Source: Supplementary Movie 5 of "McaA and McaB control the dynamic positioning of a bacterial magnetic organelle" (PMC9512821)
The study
Magnetosomes are membrane organelles holding magnetic crystals, arranged in chains. The authors delete genes from a genomic region called the magnetotaxis islet in Magnetospirillum magneticum AMB-1 and test how this affects chain organisation and positioning.

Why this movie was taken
It is the wild-type (no deletion) case in a set of live-cell movies comparing wild type with deletion strains around cell division. The cell expresses Mms6-GFP (green), a marker of crystal-containing magnetosomes. Left panel, "Merged": GFP over bright-field (grey). Right panel, "GFP": GFP alone. Imaged by HILO (inclined laser) fluorescence microscopy at 28 °C, in about 10% oxygen, under a gellan gum pad. The printed clock (hours:minutes) runs from −03:09 to 03:24; what zero marks is not stated. With 132 frames this is about 3 min per frame; the movie legend says 1 min, the methods 2 or 3 min. No scale bar is given.

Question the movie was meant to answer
Where are the labelled magnetosomes in a wild-type cell, and does their position change or not as the cell divides?

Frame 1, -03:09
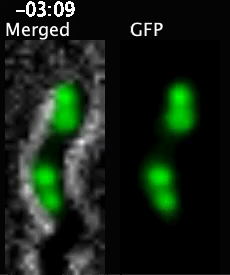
This is a single *Magnetospirillum magneticum* AMB-1 cell, a spiral bacterium that aligns with magnetic fields using magnetosomes: inner-membrane-derived compartments in which magnetite crystals grow. In this species, other work shows magnetosomes lined up along the cell, with crystal-bearing ones often in subgroups separated by empty ones. The actin-like protein MamK forms filaments beside the chain that help organise it. Together, the magnetosomes act as a compass needle, and at division the chain must be shared so that both daughters inherit one. Mms6-GFP marks crystal-containing magnetosomes, so empty ones could lie unseen in the gaps. The experiment asks whether the wild-type cell holds these positions through division, as the baseline for the islet deletions.

At the start, the cell carries two separate Mms6-GFP groups along its curved body, one near an end and one farther along, with almost no signal between them. Each group has two brighter peaks, probably clusters of magnetosomes too close to resolve. The second group lies nearer one side wall, as expected if the chain is held at the membrane. No constriction is clear, and the cell's far end is hard to define in bright field, so I can't yet say whether each group is destined for a different daughter.

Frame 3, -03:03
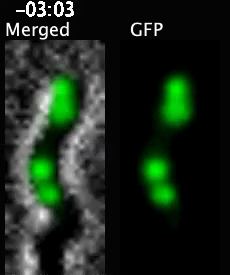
The wild-type cell holds its magnetosome pattern over these six minutes. Both Mms6-GFP groups shift together with the cell outline, by about the same amount and in the same direction, while the gap between them barely changes. The whole cell has therefore probably moved slightly under the pad, or the stage has drifted, and the magnetosomes have not travelled within the cell. Free organelles would be expected to change their spacing, so this fits crystal-bearing magnetosomes being held in place, although six minutes is too short to show what holds them.

In the second group, the two peaks look slightly better separated. That could be magnetosomes settling into distinct clusters along the chain, but a small change in focus or cell tilt would look the same. The dark cell body continues past this group with almost no label, so this stretch seems to lack crystal-bearing magnetosomes. No division constriction is clear yet.

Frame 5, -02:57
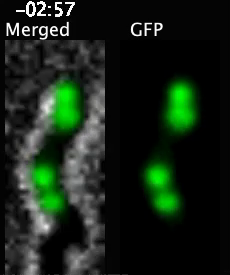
The wild-type cell keeps its crystal-bearing magnetosomes in the same two groups. Both Mms6-GFP groups and the cell outline now shift back along the cell's long axis, undoing the earlier displacement. A reversal within minutes is more like stage drift or image wobble than a cell sliding under the pad, so it says little about cell movement. The two peaks of the second group keep nearly the same spacing, which gives no support to my earlier suggestion that those clusters were moving apart.

The facing clusters of the two groups do end about 4% farther apart. In this species, cells imaged in this way double in 6 to 10 hours [PMC5550748], so even growth would add only about 1% in six minutes. A slight tilt or bend of the helical body therefore explains the change better, unless it continues.

The group near the cell end now shows a clearer waist between its two peaks, probably from a subtle focus change, because the peaks keep nearly the same spacing. The stable pattern argues against free diffusion, but does not yet test positioning during division. No constriction is clear.

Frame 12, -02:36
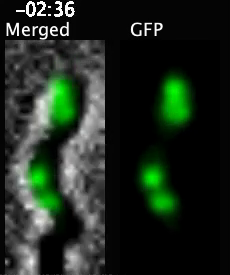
The wild-type cell keeps two separate crystal-bearing groups over these 21 minutes, but the distance between them grows. The spacing between their facing clusters is nearly steady at first, then jumps by about 6% in one three-minute step and ends about 9% larger. The two peaks within each group keep nearly the same spacing, so the magnetosomes are not simply spreading along the cell.

A change of pose probably causes most of this. The second group's cluster pair leans several degrees more slantwise around the same step, as a stiff piece of chain would if the helical body rolled or straightened. Even elongation of a cell that doubles in 6 to 10 hours, as reported for this species under similar imaging [PMC5550748], would add only about 2 to 4%, and not in one step. Some wall growth between the groups may still contribute. The waist in the end group fades and returns, which supports focus over rearrangement.

The narrowing between the groups follows the cell's spiral bend, so I don't read it as a septum. The body runs out of view, so midcell can't be placed.

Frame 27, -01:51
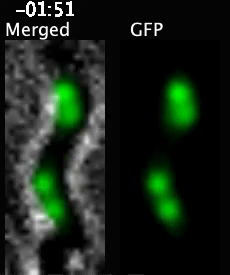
The wild-type cell keeps its crystal-bearing magnetosomes in the same two groups for another 45 minutes. Neither group splits, merges or sends label into the gap. The distance between groups goes down and up by a few percent and ends about 4% larger, near its highest value so far. Even growth of a cell that doubles in 6 to 10 hours [PMC5550748] would spread the groups by about 5 to 9% in this time. The change is therefore only slightly below what slow elongation could give, but the fluctuations are about as large, so it cannot be separated from tilt of the helical body.

The second group's pair holds its slant and nearly its spacing, so this piece of chain does not visibly realign, although the outline of its far cluster varies. The first group's pair turns by about five degrees without spreading, probably because that part of the body rolls slightly.

The cell shows no clear constriction between the groups, so this is still stability before visible division.

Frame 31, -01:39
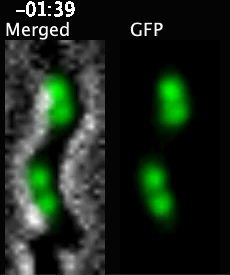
The wild-type cell keeps its crystal-bearing magnetosomes in place for another twelve minutes, with both groups still separate and almost no Mms6-GFP in the gap. The distance between them ends about 7% shorter, dipping and partly recovering along the way. Wall growth cannot reverse like this, so these swings look more like tilt or focus than magnetosomes moving together, and they again fail to support steady widening.

Late in the interval, the whole cell shifts sideways and the body outline moves with it. The second group's pair turns about five degrees closer to the cell's long axis, while the first group's pair hardly turns. A small roll or swing of the part of the helical cell around the second group explains this best, because less slant would also shorten the distance we see between groups. Magnetosomes that follow the cell body this closely are probably tethered to the envelope or a scaffold, though MamK is not visible here. The waist in the end group is clearer again, as it has been before.

No constriction deepens between the groups, so positioning during division is still untested.

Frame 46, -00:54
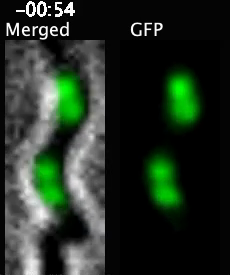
The wild-type cell still holds its crystal-bearing magnetosomes in two groups after another 45 minutes, but the groups end slightly closer together. The shortening is a single abrupt step: about six minutes in, the distance between facing clusters drops by about 7% within three minutes, then stays nearly steady. The second group's pair loses about eight degrees of slant in the same step, and neither pair changes its own spacing much at that moment. The helical body has therefore probably rolled or bent into a different pose, carrying tethered magnetosomes with it. Movement along a scaffold is less likely because the change is so sudden and then stops. Such pose changes are as large as the growth expected over this time, so they hide whether new wall is being added between the groups.

The second group's clusters look more blended at the end, as the whole cell shifts sideways, so focus or roll is the simplest reading. A very faint Mms6-GFP tail beyond this group, already present earlier, may mark a few dim or out-of-focus magnetosomes.

No constriction clearly deepens between the groups. The sharp kink beyond the second group could be a helical turn or a junction between cells, so the division site remains uncertain.

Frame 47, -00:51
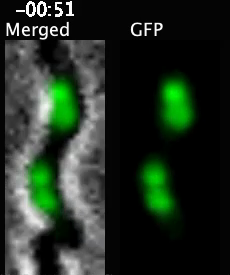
The wild-type cell keeps its crystal-bearing magnetosomes in place over these three minutes. Both Mms6-GFP groups and the body outline shift together, sideways and along the cell axis, while the gap between the groups stays essentially constant. The cell, or the stage, has therefore moved as a whole, and the magnetosomes have been carried with the body, as expected if they are tethered inside it. The slight shortening I noted earlier does not continue.

The second group's two clusters are easier to tell apart again at nearly the same spacing, so their blending was probably focus or roll. The faint tail beyond them persists and looks slightly clearer, lying within the dark body toward the kink, which fits a few dim or out-of-focus magnetosomes.

Dark body now shows more plainly beyond the first group, so my calling it the "end" group may be wrong: this could be more of the same cell, or a neighbour. No constriction clearly deepens.

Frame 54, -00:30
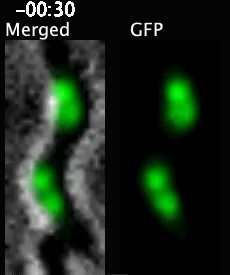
The wild-type cell keeps both crystal-bearing groups intact, but the second group turns slantwise over about 15 minutes and then holds its new angle. Its two clusters swing by roughly ten degrees with almost unchanged spacing and look more distinct by the end, so they behave like a short, fairly stiff piece of chain. The cell wall beside them and the body leading to the kink slant the same way, so this stretch of the helical cell has probably bent or rolled, carrying tethered magnetosomes with it. Sliding of one cluster along the membrane is possible but less likely.

The gap between the groups widens by almost a tenth. That roughly undoes the earlier shortening and accompanies the turn, so changing tilt explains it better than growth or transport, and almost no Mms6-GFP enters the gap.

The stretch between the groups is now narrower than before, by about a fifth, while the body beside each group keeps its width. This could be the start of a constriction, although the new pose could also change the apparent width here. The kink now looks more like two offset body segments, perhaps neighbouring cell ends, but I can't tell whether they are joined.

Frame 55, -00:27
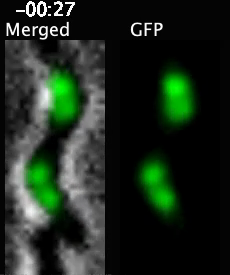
The wild-type cell keeps its magnetosome arrangement over these three minutes. Both Mms6-GFP groups and the body outline shift together, along the cell axis and slightly sideways, while the distance between the groups changes by only a few percent, within the earlier fluctuation. The second group keeps its slant and the spacing of its two clusters. That new angle is therefore not a passing flicker, which fits a short piece of chain held in a body that has settled into a slightly different pose. The waist in the first group is fainter again, probably from focus or roll.

Beyond the second group, the body carrying the faint Mms6-GFP tail seems to end bluntly beside an offset dark segment. This could be a pole of this cell overlapping a neighbour, but the two still touch, so a sharp helical bend or a finished division remains possible. The stretch between the groups is narrow but does not visibly pinch further.

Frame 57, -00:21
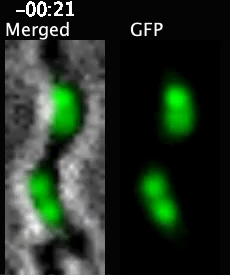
The wild-type cell carries its magnetosomes along unchanged for another six minutes. Both Mms6-GFP groups and the cell outline shift together along the cell axis, mostly in the second half of the interval, while the distance between the groups stays essentially constant. The second group keeps its slant and its two-cluster spacing. A step this abrupt without internal rearrangement is again whole-cell sliding or stage drift, and it fits magnetosomes tethered inside the body.

The label-free stretch between the groups looks slightly narrower at the end. Early septation there would be interesting, because it would leave one crystal-bearing group on each side, but a single bright-field frame is weak evidence and the spiral bend or focus could produce the same look. The narrowing needs to persist and deepen.

More dark body is now in view beyond the first group, so that group probably does not sit at a free pole, though a neighbouring cell in contact remains possible.

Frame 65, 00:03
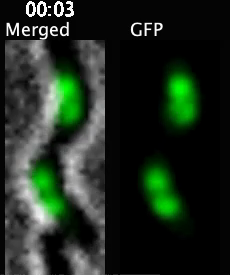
The wild-type cell appears to be constricting between its two crystal-bearing groups. The narrowest part of the body there varies from frame to frame, but over these 24 minutes it is on average about a third narrower than in the first two hours, and it is among its narrowest at the end. The body beside each group keeps its width, so contrast or focus alone is an unlikely cause. This is probably septation, in a stretch with almost no Mms6-GFP, which would place one group on each side without cutting a crystal-bearing chain.

The distance between the groups also grows by roughly 5%, because the first group moves farther along the cell axis than the second. The two clusters of the second group keep nearly the same spacing, which fits short, stiff chain pieces being carried apart by the body between them. Wall growth could produce this in a cell that doubles in several hours, but earlier changes of similar size reversed, so straightening or tilting of the helix remains as likely. Nothing abrupt happens as the clock passes zero.

Beyond the second group, the faintly labelled body now runs slightly alongside the offset segment, which favours two overlapping cell ends over a helical bend, though they still touch.

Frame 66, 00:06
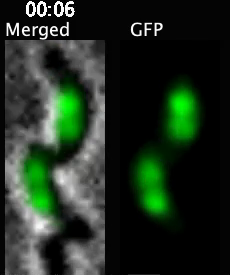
The cell now appears to be coming apart into two daughters, each carrying one crystal-bearing group. Within three minutes, the distance between the facing clusters drops by roughly a fifth, because the first group's body slides toward the second while the second swings sideways. The stretch that had been narrowing between the groups is now a sharp step, with a blunt, pole-like end beside the first body. Growth cannot act this fast, so probably a septum there has weakened or split, letting the halves hinge and slip past each other. The related *M. gryphiswaldense* constricts from one side only [PMC6414705]. A one-sided septum here could leave the halves hinged, but this movie does not show which side closed first. The halves still touch, so a sudden bend without complete separation remains possible.

The timing supports division. In the companion movies of the deletion strains, the single labelled chain splits within minutes of clock zero, so zero probably marks division, and here the hinge comes just after it.

The clusters within each pair stay within about a tenth of their former spacing, so the magnetosomes move with their own half and are not redistributed. The faint haze between groups is probably blur.

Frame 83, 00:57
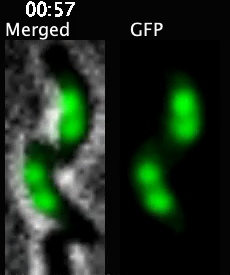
The two halves stay in their new offset pose for another 51 minutes, each keeping its own crystal-bearing group. The facing clusters end at almost the same distance, and both cluster pairs keep nearly the same spacing, so the sudden slip has not made the magnetosomes slide, merge or cross between halves. This persistence argues against a passing bend and supports division, with each chain tethered inside its daughter. The blunt end beside the first body looks more pole-like, but the halves still touch, so complete separation is not proven.

The second group's near cluster brightens until its pair looks almost even. A change in focus or roll probably explains this better than crystal maturation or added Mms6.

Beyond this group, the body gradually reaches farther past the offset segment. Growth of this daughter is possible, as is swinging or sliding of overlapping cells. Its faint Mms6-GFP tail persists, so the dim signal may include membrane-bound protein outside the main chain.

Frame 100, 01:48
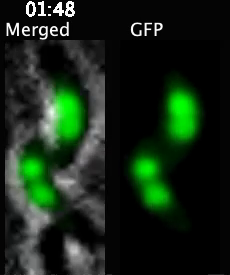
The two halves slide a little farther past each other, as two separate daughters would if growth under the pad were pushing their new poles side by side. The facing Mms6-GFP clusters come closer by just under a tenth, mostly in the first half of these 51 minutes. The first body's end also looks rounder and lies beside the second body's blunt end, so each half now seems to have its own pole. This strengthens the case for division, although the poles still touch and a small swing or tilt could also shorten the distance.

Each daughter keeps its own crystal-bearing group, with neither moving clearly to the new pole. The second group's clusters keep their spacing while its near cluster looks rounder and brighter. The first group's clusters end slightly closer together and the waist between them fades. Focus or roll probably explains these changes, because bright-field contrast also drops at the end. The faint tail beyond the second group persists.

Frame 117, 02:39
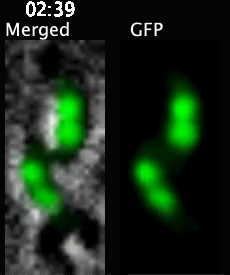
The two halves keep sliding past each other for a while, then partly swing back, and each keeps its own crystal-bearing group for another 51 minutes. The facing clusters come about a tenth closer by 02:27, continuing the earlier trend, then recover roughly half of that by the end. The slow approach fits growing daughters pressed together under the pad. The recovery shows that a swing or tilt of the bodies also contributes. The poles still touch, so complete separation remains unproven.

The recovery comes with a turn. In roughly the last 12 minutes the second group becomes more slantwise, by about ten degrees, while its clusters stay almost equally spaced. The body around it leans the same way, so this half has probably swung or rolled, carrying a stiff, tethered piece of chain with it. The first group turns only slightly, and its clusters look about a tenth farther apart as its waist returns. The same pair had looked closer earlier, so focus or tilt is more likely than spreading of the chain.

Neither group moves to the new pole or visibly recentres, as expected if the chains are held in place after division. Very dim Mms6-GFP signal follows both bodies beyond their groups, which could be membrane-bound protein, dim magnetosomes or blur.

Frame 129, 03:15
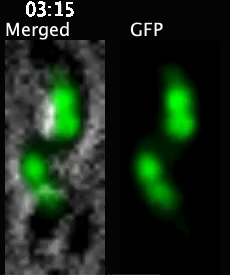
The two halves keep their separate crystal-bearing groups for another 36 minutes, but both bodies rock against each other. The facing clusters come about a tenth closer by 02:48, then recover to slightly beyond their starting distance, and neither group moves toward the new poles. The second group's slant is not fixed: it relaxes by about eight degrees, then mostly returns. The first group turns one way and then back by more than ten degrees near the end, with little change in cluster spacing. Each stiff pair probably swings or rolls with its own body, which suggests that the halves pivot at a loose contact.

The second group's far cluster dims relative to its partner, while a pale band develops across the dark body there. A new septum is one possible reading, but Mms6-GFP continues across the band without a break, so this helical turn has more probably tilted out of focus. The tail beyond this group also weakens, while the first daughter's outer tail becomes clearer, which fits changing tilt better than protein loss or transfer.

Dark material still bridges the touching poles, so division remains well supported but complete separation is unproven.

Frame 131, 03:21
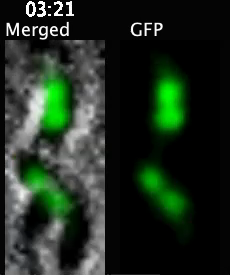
The two daughters now appear to have separated, each taking one crystal-bearing group. They barely change for three minutes, then spring apart in the last three. The distance between the facing clusters grows by more than a fifth, the bodies turn in opposite senses, and the dark bridge between their poles gives way to pale background. Growth is too slow for this, so probably the last envelope connection broke and released strain from cells pressed under the pad. Bright-field contrast also shifts, so a thin remaining link can't be excluded.

Both Mms6-GFP pairs turn with their own bodies, the second by nearly 20 degrees and the first by only about five, and neither moves to a new pole. The second pair's clusters look slightly farther apart, probably because that cell now lies flatter.

The pale band across the second daughter no longer forms a clear crossing, which weakens the septum reading. Its faint tail runs into a dark band lying beside the offset segment. That band is therefore probably this daughter's own far end, and the offset segment, which the tail does not enter, is probably a neighbouring cell.

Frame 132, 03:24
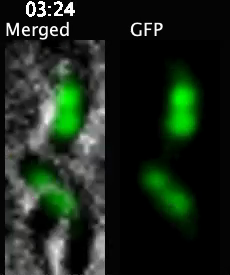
The two daughters now move independently, which strengthens the case that they have separated. In three minutes the first daughter moves sideways more than twice as far as the second and also slides back toward it, so the facing clusters end about 5% closer, undoing part of the sudden spread. Pale background still lies between the poles. Very faint Mms6-GFP signal spans the gap, probably blur, though a thin envelope link can't be excluded.

Both cluster pairs keep nearly the same spacing and angle, so each piece of chain is carried with its own daughter. The second pair looks dimmer and softer, and a pale arc again crosses that body between its clusters. Because GFP continues beneath the arc, focus or helical tilt fits better than a septum.

Over the movie, this wild-type cell's two crystal-bearing groups stay separate, and the apparent division leaves one in each daughter without visible movement toward the new poles. Tethering explains this well, but MamK's role is not tested here.

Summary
*Magnetospirillum magneticum* AMB-1 orients in magnetic fields with chained magnetosomes and must pass a share to each daughter. Mms6-GFP shows the crystal-containing ones in two groups, each with two brighter clusters. From −03:09 to 00:03, both groups ride with the curved body. They neither merge nor visibly send label into the gap. The distance between them rises, falls and rises again, following the slant of the second group, so much of this is the helical body rolling or bending. Their centres still end about an eighth farther apart than at the start, and slow elongation may contribute. From about −00:48 the label-poor stretch between the groups narrows, to about a third below its early width, while the body beside the groups does not, so septation is probably under way.

Between 00:03 and 00:06, the body hinges there and the halves slip past each other. In the companion deletion movies the labelled chain splits within minutes of clock zero, so zero probably marks division. The poles stay touching for about three hours while the halves slide and rock, then spring apart between 03:18 and 03:21, probably ending the last connection. Each daughter keeps one group. The magnetosomes move with their own body, as expected if tethered. In other work on this species, MamK anchors magnetosomes and prevents their diffusion [PMC5550748], but neither MamK nor any tether is visible here.

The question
The labelled magnetosomes lie in two groups along the body, one on each side of the later division site, and each daughter receives one. Neither group visibly travels toward the new pole or recentres, and after the hinge the distance from each group to its new pole shows no lasting trend. Position within each body therefore looks largely stable, as reported for other wild-type cells of this species through division [PMC5550748], while the groups' relative position and angle change as the bodies slip and separate. The deletion movies look different: there, one block of label near the division site splits, and in ΔMIS and Δ*mcaA* its pieces then move far apart.

The movie answers this partly. Frames −03:09 to −00:27 show the arrangement before division, 00:03 to 00:06 the hinge, 01:48 the inheritance, and 03:21 to 03:24 the separated daughters. Uncertain outer poles prevent measuring position as a fraction of cell length, small shifts could be missed, and this is one cell.

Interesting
First, the division site falls in a gap already present three hours before the hinge. In the deletion movies the labelled block itself is split at division, so the wild-type subgroups may spare the septum from having to break a crystal-bearing chain. Gaps of this kind hold empty magnetosomes in AMB-1 [PMC13170167], but this movie cannot show them. Imaging Mms6 with a general magnetosome marker and FtsZ, plus cryo-electron tomography, would test this.

Second, about three hours separate the hinge from the parting of the poles. Cytoplasmic separation may long precede envelope separation, or the pad may simply hold finished daughters together. The sudden hinge is also notable, because the few Proteobacteria tested elsewhere separated gradually [PMC4999543], though frames three minutes apart cannot time it. I am moderately confident of the delay, less of its cause. A membrane dye and photobleaching of a cytoplasmic fluorescent protein would distinguish these.

Third, each group keeps its two clusters throughout, so each daughter may already carry the halves for its next division. This is speculative, and the second pair's wider final spacing may reflect tilt. Following daughters through another division, with super-resolution imaging, would test it.

